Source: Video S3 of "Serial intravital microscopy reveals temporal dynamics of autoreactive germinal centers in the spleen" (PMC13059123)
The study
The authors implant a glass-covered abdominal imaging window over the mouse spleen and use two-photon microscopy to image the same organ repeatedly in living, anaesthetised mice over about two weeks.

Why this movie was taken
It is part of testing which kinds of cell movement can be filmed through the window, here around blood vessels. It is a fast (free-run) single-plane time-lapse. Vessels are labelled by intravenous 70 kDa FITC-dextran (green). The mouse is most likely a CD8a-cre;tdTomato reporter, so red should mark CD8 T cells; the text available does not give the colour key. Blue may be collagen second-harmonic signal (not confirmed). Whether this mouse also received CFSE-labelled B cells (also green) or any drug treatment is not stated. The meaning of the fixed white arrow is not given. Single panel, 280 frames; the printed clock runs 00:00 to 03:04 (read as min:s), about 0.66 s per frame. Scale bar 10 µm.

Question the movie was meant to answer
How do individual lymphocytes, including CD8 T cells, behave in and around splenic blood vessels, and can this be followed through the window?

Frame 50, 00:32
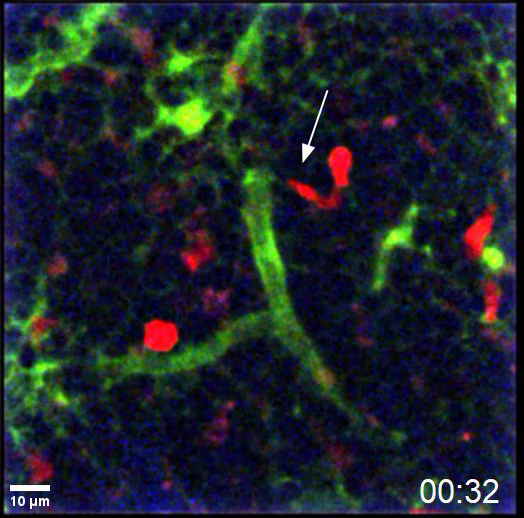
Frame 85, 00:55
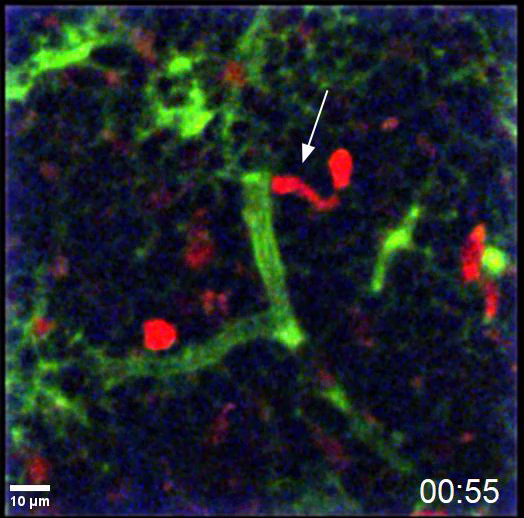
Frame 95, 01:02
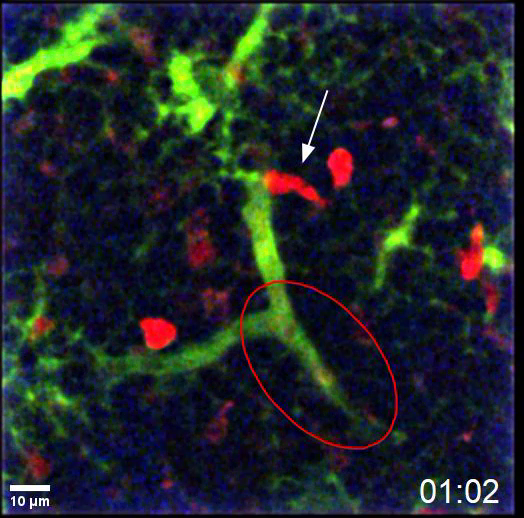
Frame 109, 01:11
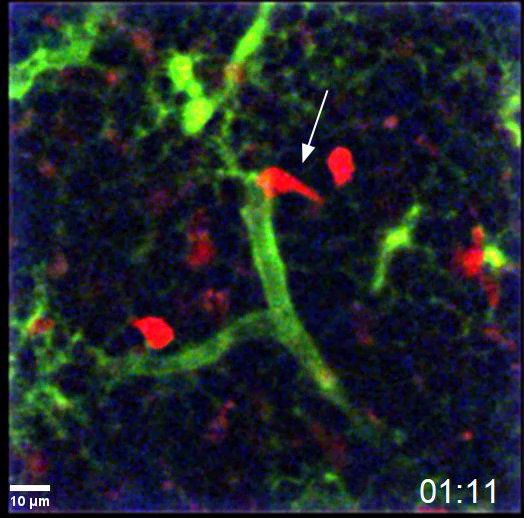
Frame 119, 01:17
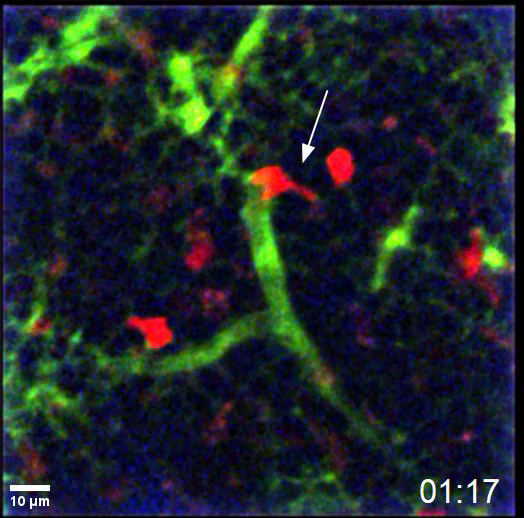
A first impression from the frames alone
A dextran cap and side strand appear at the vessel end before the T cell gets there, and the cell stops at that site. Seen: the capillary's upper end is diffuse at first. From about 00:25-00:31 a bright dextran spot appears at one corner, and by 00:36 it is a band across the end. From 00:41 to 01:11 a spur and a thin strand run from it toward the irregular patch. The T cell, still several micrometres short when the cap appears, extends to this band and arrests there. The strand later breaks up. The notes do not describe this sequence. Inference: it may be a transient plasma channel or wall opening linking capillary and red-pulp spaces, and possibly a cue or gap the T cell uses. A slow focus drift revealing an existing bend or connection is the main alternative.

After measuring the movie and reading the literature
Plasma pocket brightens where T cell later stops
In one mouse spleen movie, a small pocket of bright dextran appeared once at the visible end of a capillary, and 23-30 seconds later a T cell reached that spot and stayed, but nothing shows that it was a new opening or that it guided the cell.

What cannot be settled comes first. This is one event in one single-plane movie. Whether the capillary truly ends, opened, or attracted the T cell needs z-stacks, endothelial label and more events. The other two movies lack dextran-labelled vessels.

The spleen has an open circulation: mouse terminal arterioles release blood into marginal zone and red pulp (stated), and human capillaries end in open funnels. Here a forked capillary ends in view beside a dextran-filled mesh.

The first reader's sequence is real. The vessel end brightens about threefold from frame 40 and exceeds the adjacent lumen by frames 81-90. A spur follows, peaking at frame 99, then a slower strand toward the irregular patch. At onset the CD8 T cell's visible tip is almost 7 µm from the vessel; it crosses the edge 23-30 s after the cap's half-maximum and then stays there to the end. Red in the cap before contact is bleed-through.

Whole-field focus drift fits poorly: the cap changes by 1.06 of its mean while 6 of 6 comparison regions change by 0.09-0.17. A tilt confined to this vessel end remains untested.

A fast plasma channel is not supported. While the cap is bright, 3 of 3 other lumen sites share mid-vessel fluctuations, and 0 of 3 outside sites (strand, spur, patch) do. Two results limit this: the cap itself does not clearly share them then (0.19, p 0.16), and the spur does weakly later (0.23, p 0.045). The strand runs around dark cell-sized holes, so slow plasma between cells fits, but a dextran-loaded phagocyte process is also possible.

The brightest point slides across the vessel at about 12 µm/min, as if local structures rearranged. I infer a plasma pocket that the T cell later displaced or covered (about 55%). A hidden leader cell is the most novel version; a search for a dark gap in the lumen did not find one.

Guidance is not shown. The T cell was advancing before cap onset. Of 17 dextran-rise sites in the field, 4 larger than the cap, only the cap was followed by a new red cell.

The paper says only that CD8 T cells circumnavigate vessels or are carried by flow; none of Figures 1, 2, 3, 6 or the supplementary legends shows this experiment. The nearest study opened images T cells along dextran-labelled splenic vessels. What remains new is the order of events, once.

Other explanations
(1) Focus drift or a local tilt revealing a fixed bend or connection (the first reader's main alternative): about 15%. Against whole-field drift: the paper gives about 10 µm in 25 min, about 0.1 µm over a 15-frame rise if steady (arithmetic); 6 of 6 comparison regions do not change; lumen half-width falls only from 23 to 20-22 px with steady edge sharpness. For it: a tilt confined to a vessel leaving the plane is untested. (2) Newly opened fast channel or wall opening from capillary to patch: about 10%. With common motion regressed out, in frames 45-117, 3 of 3 other lumen sites covary with mid-vessel (upper 0.44, lower 0.43, side 0.44, p about 0), but 0 of 3 outside sites do: strand -0.14 (p 0.23), spur 0.06 (p 0.68), patch -0.12 (p 0.41). The cap itself is only 0.19 (p 0.16) then, so the test lacks power to exclude a weak link. In frames 120-225 spur is 0.23 (p 0.045, uncorrected), which goes against my reading, and strand 0.11 (p 0.18). Slow seepage is not excluded. (3) Dextran-laden phagocyte process: about 15%. Splenic macrophages take up 70 kDa dextran and the patch is branched; red/green does not separate patch from plasma. (4) Thin or out-of-plane part of the T cell disturbs the lumen before its visible tip arrives: about 5%; no red beyond bleed-through ahead of the tip. (5) Cap as cue for the T cell: not testable with one event; the tip was already advancing from about frame 25-30, before cap onset at 40, and 16 of 17 dextran-rise sites drew no new red cell, though most are far from one.

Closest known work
Nearest opened: PMC7237890 (opened in passages): mouse spleen intravital imaging with 2,000 kDa FITC-dextran; T cells released from arterioles latch onto perivascular stroma and migrate along vessels. Same: T cells against dextran-labelled vessels in open circulation. What is left as new: the second-scale order of a dextran pocket at a vessel end, then a T cell settling there, in one event; not found in the passages read. PMC13059123 (source; opened in passages): same movie, no cap or strand. PMC9526706 (opened in passages): fixed human spleen, capillaries end in open funnels, often just after a branching. Same: anatomy that would explain a forked capillary ending in mesh. Differs: static, human. PMC10761324 (opened in passages): mouse, 70 kDa dextran, open-ended terminal arterioles, macrophages take up dextran; studies marginal-zone B cells and red cells. PMC13721799 (opened in passages): three-photon spleen lymphocyte motion; no dextran passage found. PMC5805169 and PMC8021519 (search abstract only): open capillary ends or open capillary network in human spleen.

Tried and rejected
Duplicate frames and lateral drift: none or at most about 0.5 px. Whole-field focus change: not supported by local controls. Red cell already at the cap: rejected in plane, red is bleed-through. Fast plasma coupling of the strand: not found, while the same test finds it between lumen sites; the cap itself also fails it while bright. The first version was confounded by common motion. Stagnant plasma from low fluctuation: region CV 0.046 against 0.069-0.096 in lumen, but 0.109 against 0.13 per pixel at matched brightness, so not used. Cap as unique: rejected, 4 of 17 rise sites are larger (the earlier list in a check contained drawn-ellipse artefacts and was redone). Dark leader cell in the lumen: not found.

